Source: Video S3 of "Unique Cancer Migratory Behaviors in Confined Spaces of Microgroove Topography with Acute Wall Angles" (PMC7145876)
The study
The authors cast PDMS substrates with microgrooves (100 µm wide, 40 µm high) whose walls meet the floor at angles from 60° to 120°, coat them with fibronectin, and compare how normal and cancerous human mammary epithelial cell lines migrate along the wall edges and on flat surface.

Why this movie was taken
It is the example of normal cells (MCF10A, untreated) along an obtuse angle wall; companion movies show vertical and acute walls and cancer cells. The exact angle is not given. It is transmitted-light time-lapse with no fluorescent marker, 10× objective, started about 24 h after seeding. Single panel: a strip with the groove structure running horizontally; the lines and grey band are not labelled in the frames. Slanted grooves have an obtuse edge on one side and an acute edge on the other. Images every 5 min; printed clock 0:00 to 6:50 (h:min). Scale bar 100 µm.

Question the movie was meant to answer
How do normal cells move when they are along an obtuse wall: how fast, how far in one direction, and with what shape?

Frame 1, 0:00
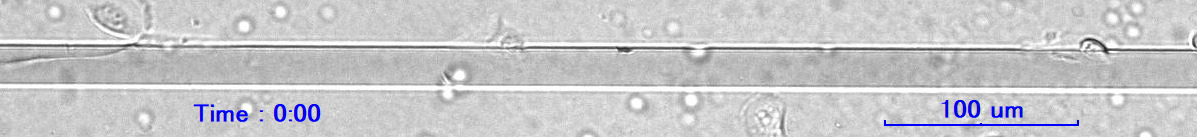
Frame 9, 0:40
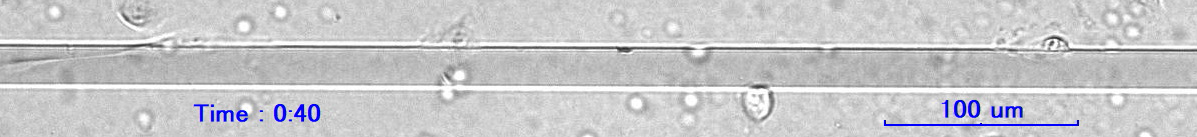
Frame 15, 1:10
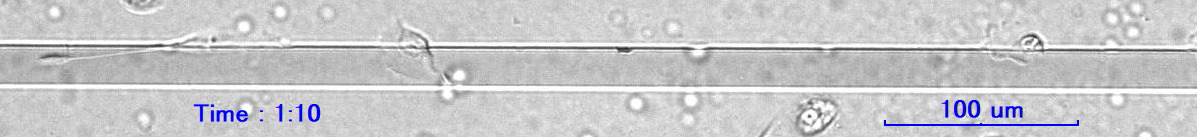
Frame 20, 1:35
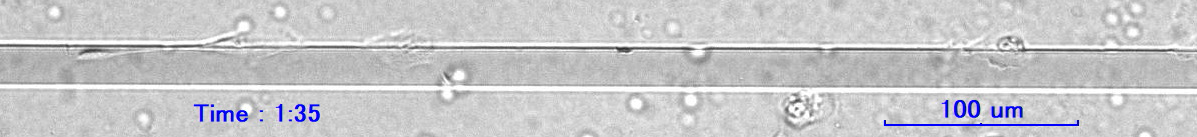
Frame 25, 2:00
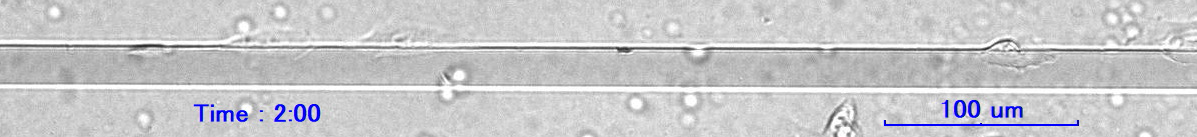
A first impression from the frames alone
The two borders of one wall behave differently: cells reach the far border repeatedly but none settles on it or travels along it. Seen: at about 0:35, 1:25-1:45, 2:50-2:55, 3:50, 4:40, 5:20-5:25 and 6:35, a cell or margin comes up to or near the far border. Each then turns, draws in or leaves, and none is seen crossing onto the band. Several become thick ovals afterwards (0:40-0:45, 3:05, about 2:00). Over the same time every sustained run follows the other border. From the wall side the far border is reachable, since the midway cell's arm ends near it and a far-end daughter's tip reaches it. Inference: one border may be the concave foot and the other the convex rim. Bending outward over a rim may cost adhesion or trigger contraction, so 'wall edge guidance' would apply to only one of the two edges. Some visits may be the same cell returning, so the count of independent cells is uncertain.

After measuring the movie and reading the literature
Cells follow the wall's foot, not its rim
In one movie four normal breast cells travelled along the bottom corner of a sloped wall, while none of seven visits to the strip beside its upper rim, by perhaps only two cells, led to a cell body crossing the rim or running along it.

What cannot be tested comes first: the crop shows only about 23 µm of ridge, so turning far from the rim cannot be measured; the visitors are at least two cells (two in view together) but may be no more; and there is no marker of contraction or adhesion. Any cause is untested.

The first reader could not say which border was floor and which was rim. Figure 1b settles it: the same dark line, grey band and white line are labelled as the 120° side. The band measures about 21 µm, which for a 40 µm wall gives roughly 118°. The dark line is the concave foot and the white line the convex rim.

The asymmetry is seen. Four cells travel 66 to 166 µm along the foot. Ridge cells appear only within one stretch of about 63 µm and none runs along the rim. The slope near the rim is 1.5% occupied against 18% near the foot.

The contact list is too generous. Of seven visits, three overlap the rim (one weakly), two touch only with a faint edge or extension, and two turn 7 and 12 µm short. None brings a body across, although at 0:35-0:40 a margin spills slightly over. Rounding follows overlap twice; a third thick cell had only a faint extension at the rim, so the link is open.

Is non-crossing surprising? I simulated wandering with the paper's flat speed and persistence and a transparent rim. Most visits would leave without touching, as two here did. But after touching, about 78% should cross, so none of three overlaps has p about 0.01. This speaks against pure wandering and for a partial barrier. It is weakened by repeat visits, an assumed 10 µm cell radius, and contacts made by thin margins rather than bodies. I put the barrier at about 0.55. One cell from the floor side also stretches to the rim without crossing.

The companions hardly help. One movie shows the same band: its cells follow the foot and the strip by the rim stays empty. Several captions do not match the walls seen.

The paper plots edge and flat motility (Fig 2) and the share of motile cells (Fig S1) but does not compare foot and rim. Convex avoidance is known; epithelial cells gather at sidewalls; Schwann cells on plateaus instead keep to the edge. This is a thinly sampled new case of a known kind. The uncropped original field, scoring ridge-top cells at the rim and in mid-ridge, would decide it.

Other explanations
1. Ordinary flat-surface wandering, no rim effect. FOR: persistence 18±2 µm is shorter than the ~23 µm strip; 2 of 7 visits turn short of the rim; most null visits leave untouched. AGAINST: the same null predicts ~0.78 crossing after touch, against 0 of 3. ~0.4.
2. Contact triggers contraction and rounding. FOR: ovals at 0:40 and 3:05 follow overlap. AGAINST: cell 6 was already thick when only a faint extension touched; no marker. ~0.1.
3. Crop and selection: strip cut around foot cells; isolated extended cells chosen for analysis. It inflates the occupancy contrast (~0.8) but does not explain non-crossing.
4. Bright rim hides cells. AGAINST: overlaps show as dips to 147 and 197, and a rider would show in neighbouring strips. ~0.05.

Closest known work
Nearest opened: PMC3176770 (passages read): Schwann cells on PDMS plateaus tend to have PERSISTENT contact with the edge, and groove-floor cells infrequent contact with corners and walls. Same comparison, opposite result, other cell type.
PMC4084502 (opened, passages read): hTERT-HME1 epithelial cells on pillars and pits; density rises at sidewalls; cells on pillars go to the sidewall or stay on top. Close cell type; not simple rim avoidance.
PMC5484713 (opened, passages read): same group, 90-123° walls, weaker guidance at obtuse angles, wall climbing; no rim score in passages read.
PMC6162274 (abstract only): cells avoid convex regions and settle in concave valleys on smooth surfaces.
PMC12137650 (abstract only): same general statement for T cells.
LEFT AS NEW: only non-crossing at a sharp ~118° rim by MCF10A cells, in 7 visits by perhaps two cells.

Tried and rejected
Drift or splice. Bright rim hiding cells. 'Contacts at all seven times': 3 overlaps, 2 faint touches, 2 misses. My own earlier view that the 5:15-5:20 oval was contact-free: withdrawn after the enlarged view. My own earlier view that wandering alone explains the turns: weakened by the null. Exact ridge occupancy: rejected, clock digits in strip. Captioned obtuse companion MOESM5 as replicate: wall looks near vertical.

